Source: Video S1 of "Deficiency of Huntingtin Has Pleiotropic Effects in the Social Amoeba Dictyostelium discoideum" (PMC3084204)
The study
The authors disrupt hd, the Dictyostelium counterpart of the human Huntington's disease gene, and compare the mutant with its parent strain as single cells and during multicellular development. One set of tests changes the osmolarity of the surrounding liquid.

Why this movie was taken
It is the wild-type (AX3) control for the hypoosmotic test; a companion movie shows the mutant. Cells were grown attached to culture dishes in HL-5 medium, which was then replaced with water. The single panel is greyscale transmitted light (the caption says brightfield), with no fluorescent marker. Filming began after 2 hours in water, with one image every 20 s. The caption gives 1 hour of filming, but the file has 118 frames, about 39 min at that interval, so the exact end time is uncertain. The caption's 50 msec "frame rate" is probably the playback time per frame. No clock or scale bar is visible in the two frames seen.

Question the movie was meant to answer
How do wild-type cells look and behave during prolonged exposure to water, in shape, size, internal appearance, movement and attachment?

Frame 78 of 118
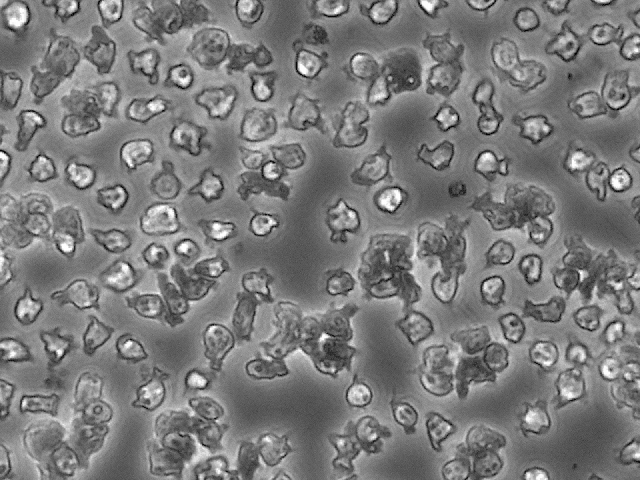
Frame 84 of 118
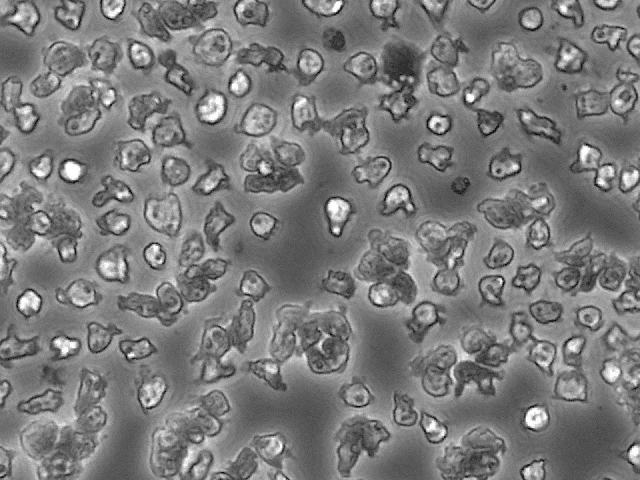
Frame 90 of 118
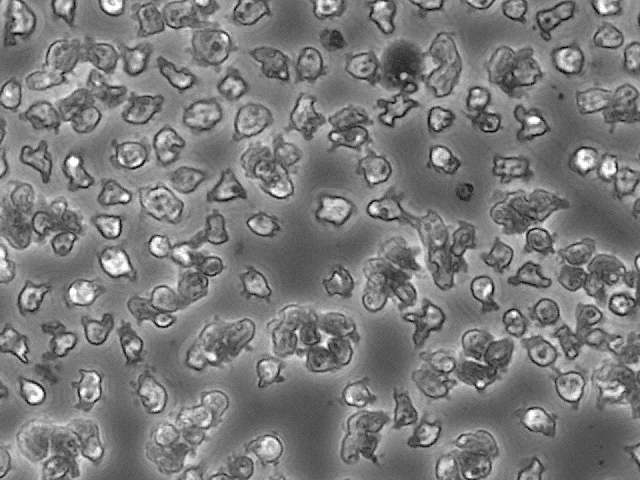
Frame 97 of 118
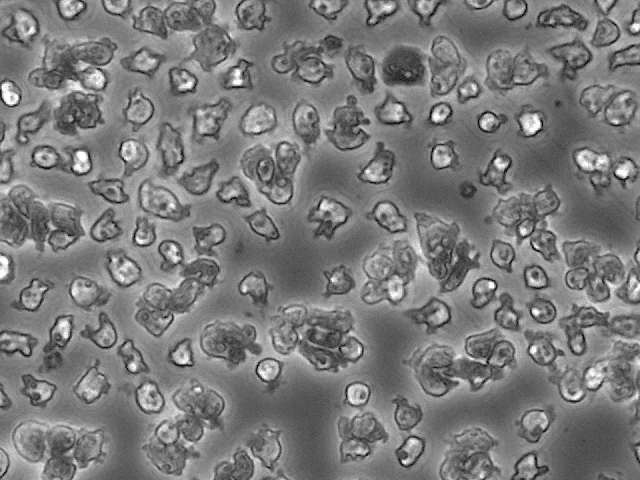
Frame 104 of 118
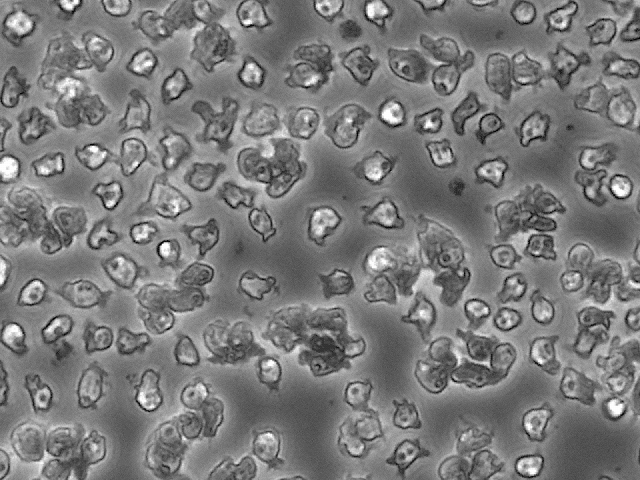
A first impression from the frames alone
One cell-sized body becomes a dark, smooth, soft-edged dome for several minutes, then regains ordinary cell texture. Seen: the body is dark and ragged at frame 74, smooth and uniformly dark from about frame 78 to 97 (about 6 min), and grey and textured again by frames 101-104, while neighbours stay sharp. Earlier notes followed it to a tapered cell with a visible inclusion. Established: water entry should swell and smooth a cell whose contractile vacuole falls behind, and the companion hd mutant cells are described as smooth, dark spheres. Inference: a single wild-type cell may have passed briefly into the mutant-like state and recovered, which would make the mutant phenotype a failure of recovery and not a separate condition. A cell lifted out of focus on its neighbours is the main alternative.

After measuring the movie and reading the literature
One amoeba briefly turns dark, then recovers
In water, one large wild-type amoeba (1 cell, 1 movie) spreads over about a quarter to a half more area, turns dark and mostly smooth for about six minutes and then returns to normal, which fits a temporary flattening better than a visit to the swollen state of the huntingtin mutant, although its height was not measured.

One question cannot be settled here: the cell's height was not recorded, so thinning and swelling cannot be separated for certain. The finding rests on 1 cell in 1 movie.

The event is seen clearly. A large wild-type cell near the top of the field darkens from about frame 74, is very dark and mostly smooth from 80 to 97, and is a textured, tapered cell again by 102-104. It is followed to the last frame without swap or division. Its smoothed minimum falls from 89 to 51 while the field median stays at 121-122. No other object is as large and dark.

Despite the caption these are phase-contrast images (Figure 4E). Compact cells look bright and thin sheets dark, so darkening indicates less material per unit area, with or without water entry. Area rises about 1.2-1.35-fold and falls back. The same cell had an earlier, milder dark episode around frames 16-40, when it was visibly spread with a spiky margin. In both of these 2 episodes area and brightness run opposite (rank correlation -0.80 and -0.96). Across 533 other outlines larger cells are darker, but weakly (-0.31). The strong episode starts with a graded, fringed sheet and ends as a flat, cornered cell. I infer transient spreading and thinning, at about 0.65; what triggers it is untested.

The first reader suggested a brief mutant-like state. The mutant spheres have stronger halos (1.3 against 1.08-1.19 of background), are rounder (median 0.96 against mostly 0.84-0.92), and rarely hold a bright spot (5 of 216 measurements), whereas this cell holds one to four. The spots are probably vacuoles, but no marker shows it. Evidence on the other side must be stated: at frame 96 the cell is nearly as round as a mutant (0.91-0.94), its edge is then about as steep as theirs, swelling would also enlarge its area, and the two movies differ in contrast. Swelling therefore keeps about 0.18. Loss of focus alone is less likely, since the spots stay compact and nothing is visible beneath.

The paper reports initial swelling and recovery of wild-type cells, and failure of the mutant, at population level; it does not mention this event. Reversible flattening of single cells is known in an NF1 mutant, and early rounding with recovery in distilled water in wild type. What is new is one more instance, in a wild-type cell in water. Interest is low without height or volume imaging of many cells.

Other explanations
(1) Brief osmotic swelling with recovery (about 0.18). For: cells in water, smooth interior, area increase, vacuole-like spots, rounded outline at frame 96. Against: halos 1.08-1.19 against 1.3 in mutant spheres, circularity mostly 0.84-0.92 against median 0.96 in 32 spheres of one frame; a bright spot above 0.25 contrast in only 5 of 216 sphere measurements (five frames, repeated cells) against 0.47-0.67 in the body. Video S2 has lower contrast and unverified magnification, so this comparison is not decisive, and an attached swelling cell need not be a sphere. (2) Lifted out of focus (about 0.09). For: soft outline; dark-rimmed inclusions turn to bright spots and back, as a height change could do. Against: spots stay compact, no cell is visible beneath, area and darkness change together. (3) Mitotic rounding (about 0.04). Against: no division through frame 118; rounded cells are bright here; contractile vacuoles are reported to break down at metaphase (PMC9344532), whereas spots persist, though no marker shows that they are contractile vacuoles. (4) Cell swap or dying cell (about 0.02). Against: continuous track, motile shape afterwards. (5) Imaging or display artefact (about 0.02). Against: steady field and neighbours.

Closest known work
Nearest: PMC9563996 (opened): single NF1-lacking Dictyostelium cells switch reversibly between amoeboid and flattened, spread states with larger projected area; 48 events in 94 recordings of about 38 min. Same: reversible spreading and area rise within one cell. Different: mutant, starved, fluorescent, moving fan; here AX3 in water, almost stationary. Left as new: one wild-type example in water seen as darkening in phase contrast, which is slight. PMC5012570 (opened): wild type in distilled water rounds at 10 min and regains shape by 20; tspC mutants recover slowly. Same: swelling with recovery, and a mutant defect read as slow recovery. Different: immediate response, not a late event. PMC7262877 (opened): contractile vacuoles after 2 h in water in parents and cpnA mutants; no transient darkening in passages read. PMC9344532 (opened): contractile vacuole at the cell rear, breakdown at metaphase. PMC7156592 (opened): cells 7-9 um thick, about 2 um under agar; flattening is imposed.

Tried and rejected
Fixed-threshold area depends on darkness and merges with neighbours at frames 82-90; contour tracing is preferred, minus frames 86-92. Other dark tracks: the one checked closely (x 325, y 349) is a cell in a clump that regains its outline; the one at x 343, y 35 looks like a small particle; the rest were not inspected individually. In a check, 8 of 533 outlines of other objects were at or below 0.65 of background and were not inspected; the outlines include merged or partial cells. The automatic spot counter missed visible spots, so spot number is by eye. Absolute size and dry mass were not derived: no scale bar, unverified magnification, and phase contrast is not linear. Checks gave no usable printed numbers (missing module; no text), and 38 repeats 36.

